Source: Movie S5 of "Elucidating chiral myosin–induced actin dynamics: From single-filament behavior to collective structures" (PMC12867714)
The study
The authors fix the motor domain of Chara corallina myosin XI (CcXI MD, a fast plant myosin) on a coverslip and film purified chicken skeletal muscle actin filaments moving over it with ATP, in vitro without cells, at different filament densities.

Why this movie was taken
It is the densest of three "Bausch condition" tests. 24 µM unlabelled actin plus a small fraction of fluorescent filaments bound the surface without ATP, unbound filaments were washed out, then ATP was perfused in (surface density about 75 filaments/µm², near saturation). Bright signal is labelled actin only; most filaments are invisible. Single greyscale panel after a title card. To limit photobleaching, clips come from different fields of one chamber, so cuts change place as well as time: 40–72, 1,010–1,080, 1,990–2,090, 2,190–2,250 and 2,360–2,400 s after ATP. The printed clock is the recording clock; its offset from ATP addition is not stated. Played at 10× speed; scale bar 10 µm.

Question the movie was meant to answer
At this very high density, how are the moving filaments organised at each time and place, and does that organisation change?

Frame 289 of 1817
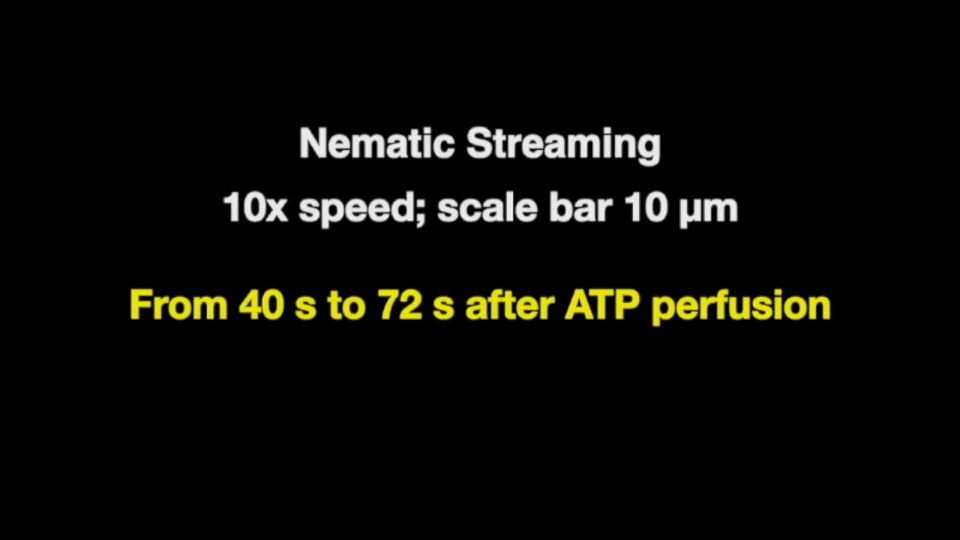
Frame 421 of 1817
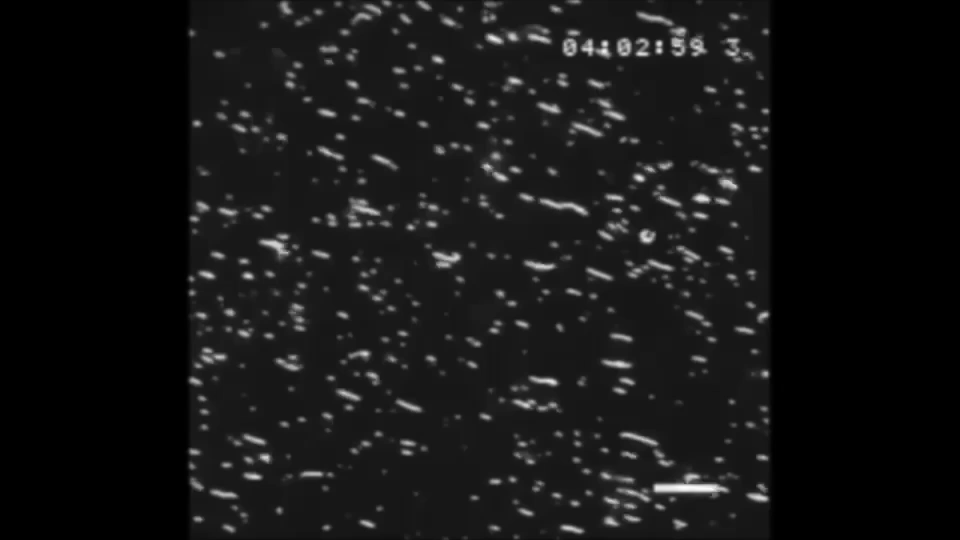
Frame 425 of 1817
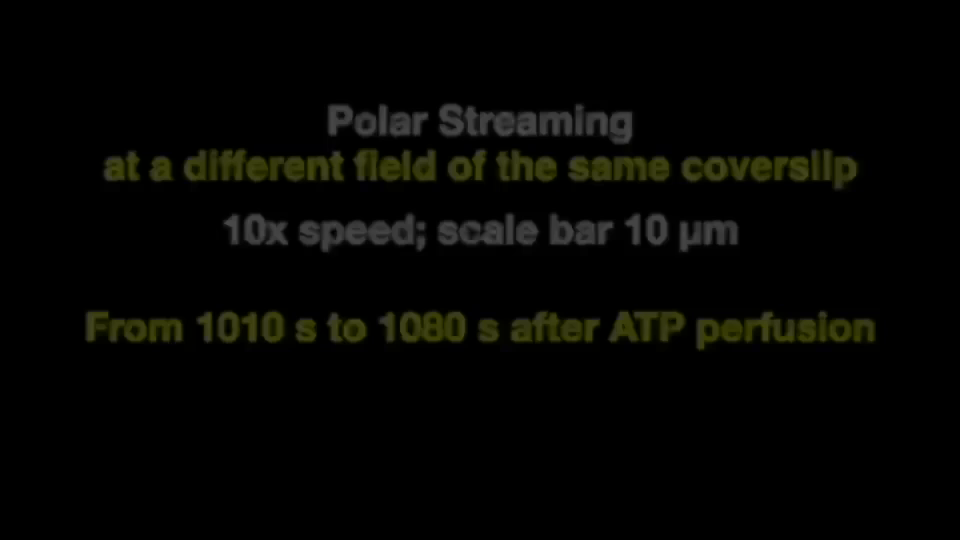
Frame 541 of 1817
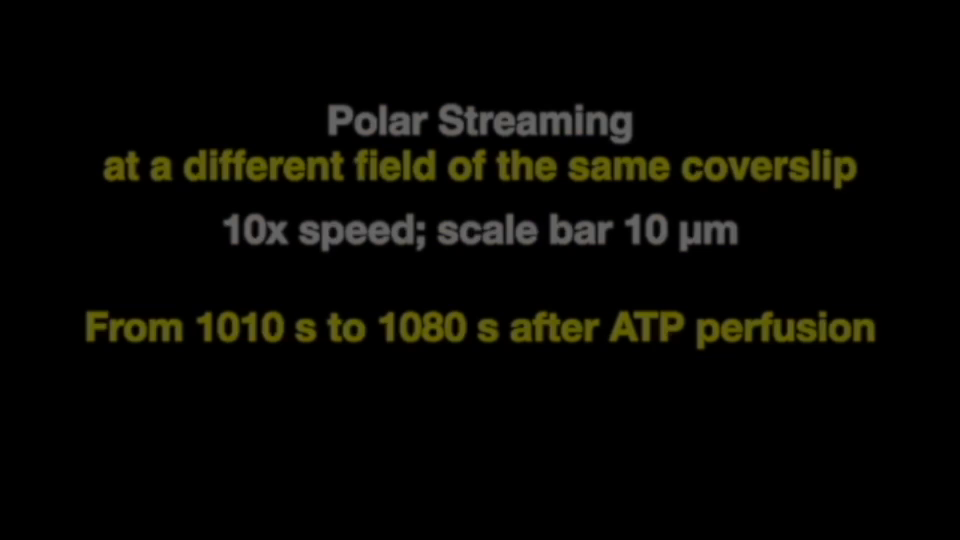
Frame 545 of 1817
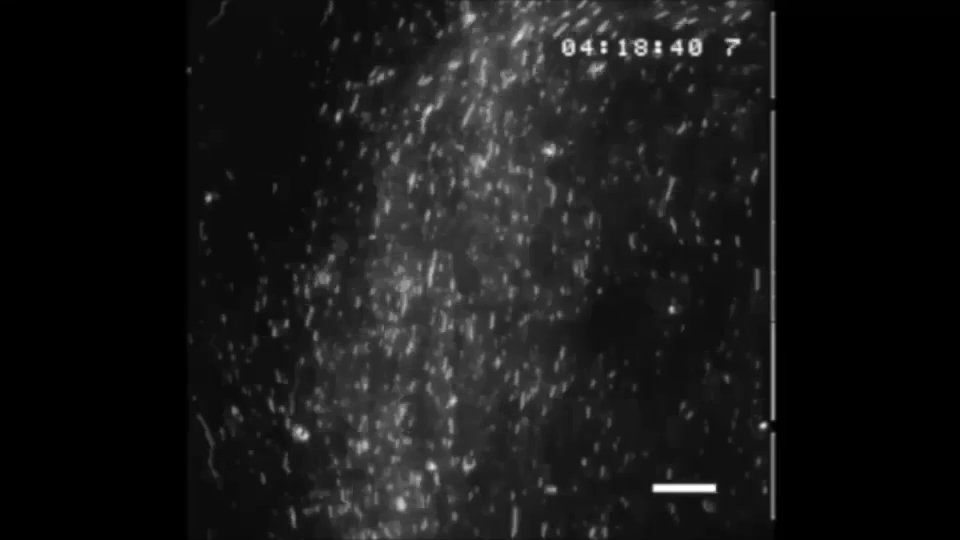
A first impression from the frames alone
The clip titled nematic is already almost wholly one-way. Matched labelled filaments going one way outnumber the others by about 25 to 1, at equal speed and with no separate lane for the minority. Two-way traffic on one axis does exist, so the title is not empty, but this patch is close to polar within about a minute of ATP. A filament cannot swap its ends, so fast polarity sorting by collisions, flow-biased turning at perfusion, or selective loss of one polarity would each be needed. Another possibility is that the field is one large domain of a pattern that is balanced only at a larger scale.

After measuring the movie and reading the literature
"Two-way" actin stream is already mostly one-way
In one field of the densest test, filmed about a minute after fuel (ATP) was added and labelled as two-way traffic, 508 of 551 tracked actin filaments already glided the same way, while the two-way movie made at a similar density gave balanced to about 2.5:1 traffic in its four fields.

Limits first. This is one field of one chamber. Nothing before 40 s and no neighbouring field at the same time was published, so the cause of the bias and its extent are untested.

A gliding actin filament always leads with the same end, so its direction of travel reports its polarity. A nematic stream carries similar numbers each way; a polar stream does not. The 40-72 s clip of Movie S5 is titled nematic, and Fig. S5 draws two arrows each way on a frame from it.

In the pixels, 508 of 551 distinct tracks go up-left and 41 down-right. Cross-correlation gives 12.7:1. Spots injected into the real frames show that the minority is under-detected; with that correction the estimates span about 7-19:1, a minority of 5-12%. The first reader's 25:1 is therefore too high, but the strong one-way excess stands. Both groups glide at about 2.3 um/s while a stuck object stays still, so drift and bulk flow are excluded. Kymographs show that the minority is real, and it has no lane of its own.

The same tracking in Movie S6, where actin and ATP enter together at similar density, gives 20:18, 102:82, 19:19 and 82:33. Three of four fields are nearly balanced; the fourth is 2.5:1, so moderate imbalance also occurs in a stream rightly called two-way. Movie S4, at lower density, is 180:21 by tracks but 4:1 by correlation. No density trend can be claimed.

The bias does not clearly change during the clip: 239:21 in the first half, 269:20 in the second. Sorting at a constant rate from an equal start at ATP addition would fall faster than measured, so most of the asymmetry was set earlier or sorting had slowed. All five resolved Bausch streaming clips have an upward component, which hints at an inflow bias, but they come from two chambers, and S6 was perfused too. A pattern balanced over a larger area would make "nematic" true at that scale and remains open.

The source reports polar streaming from 1010 s and gives no direction count in the text, figures and table I read. Polar order is established for muscle myosin, and theory allows nematic order to become polar as density rises. What is new is the count, and with it a doubt about the label and timing of one field. Filming several fields from ATP arrival, with inflow reversed, would settle the cause.

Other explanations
A-C answer different questions (cause or scale) and can overlap, so their probabilities do not sum to one.
A. Flow-biased turning or landing at perfusion (about 30%). For: the authors say the axis follows inflow; 5 of 5 resolved Bausch streaming clips have an upward component, 4 of 5 up-left, but these are only two chambers. Against: S6 was also perfused with ATP and is 1:1 to 2.5:1. Missing test: reverse the inflow.
B. Collision sorting (about 35%). For: known in dense actin assays. Against a constant rate from 1:1 at ATP: this needs a logit slope near -0.068 per kept frame (my estimate); measured -0.023, bootstrap 95% -0.039 to +0.017. Missing test: film 0-40 s.
C. One large domain of a pattern balanced overall (about 40%), which would make the title true at larger scale. Missing test: neighbouring fields at the same time.
D. Selective loss of one polarity (about 5%). Minority tracks are shorter-lived, but injected controls account for much of that; not excluded.
E. Drift, bulk flow or mis-matching (under 3%). Excluded by fixed object, equal opposite speeds, lag scaling, kymographs and S6.
F. Labelled filaments unrepresentative (about 8%). ~4 nM labelled actin also entered with ATP. Not testable.

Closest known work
Nearest opened: PMC12867714 (source). Same movie; calls this clip nematic and reports polar streaming from 1010 s in another field. Left as new: the direction count for this clip and for S4 and S6.
PMC5489493 (passages opened): skeletal HMM; polar clusters arise by seeding and acute-angle collisions, in time traces of 7.8-34.5 min, near 5-10 filaments/um2, without pre-alignment. Same kind of polar order; motor, density, pre-alignment and timing differ.
PMC7749307 (passages opened): theory; mostly nematic collisions with a polar bias can pass from nematic to polar order as density rises. Does not address this system or timing.
SkII papers cited by the source (refs 11-14) were not found open and not read, so early polar order may already be described there.

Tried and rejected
Aliasing between kept frames: rejected, peak position scales over 1-3 steps. Drift or bulk flow: rejected. Tracking bias against the minority: real, lowers the ratio. My earlier minority of 5-9% from links was too narrow; distinct tracks widen it to 5-12%. My earlier wording that protocol rather than density decides polarity is withdrawn: one chamber each, and S4 (41/um2) is 4:1 to 9:1 depending on method. Sorting during the clip: not detected, although the last four frames have only 3-4 minority links each. S7: unresolved. V-shaped kymograph tracks: not followed up; could be U-turns or crossings.

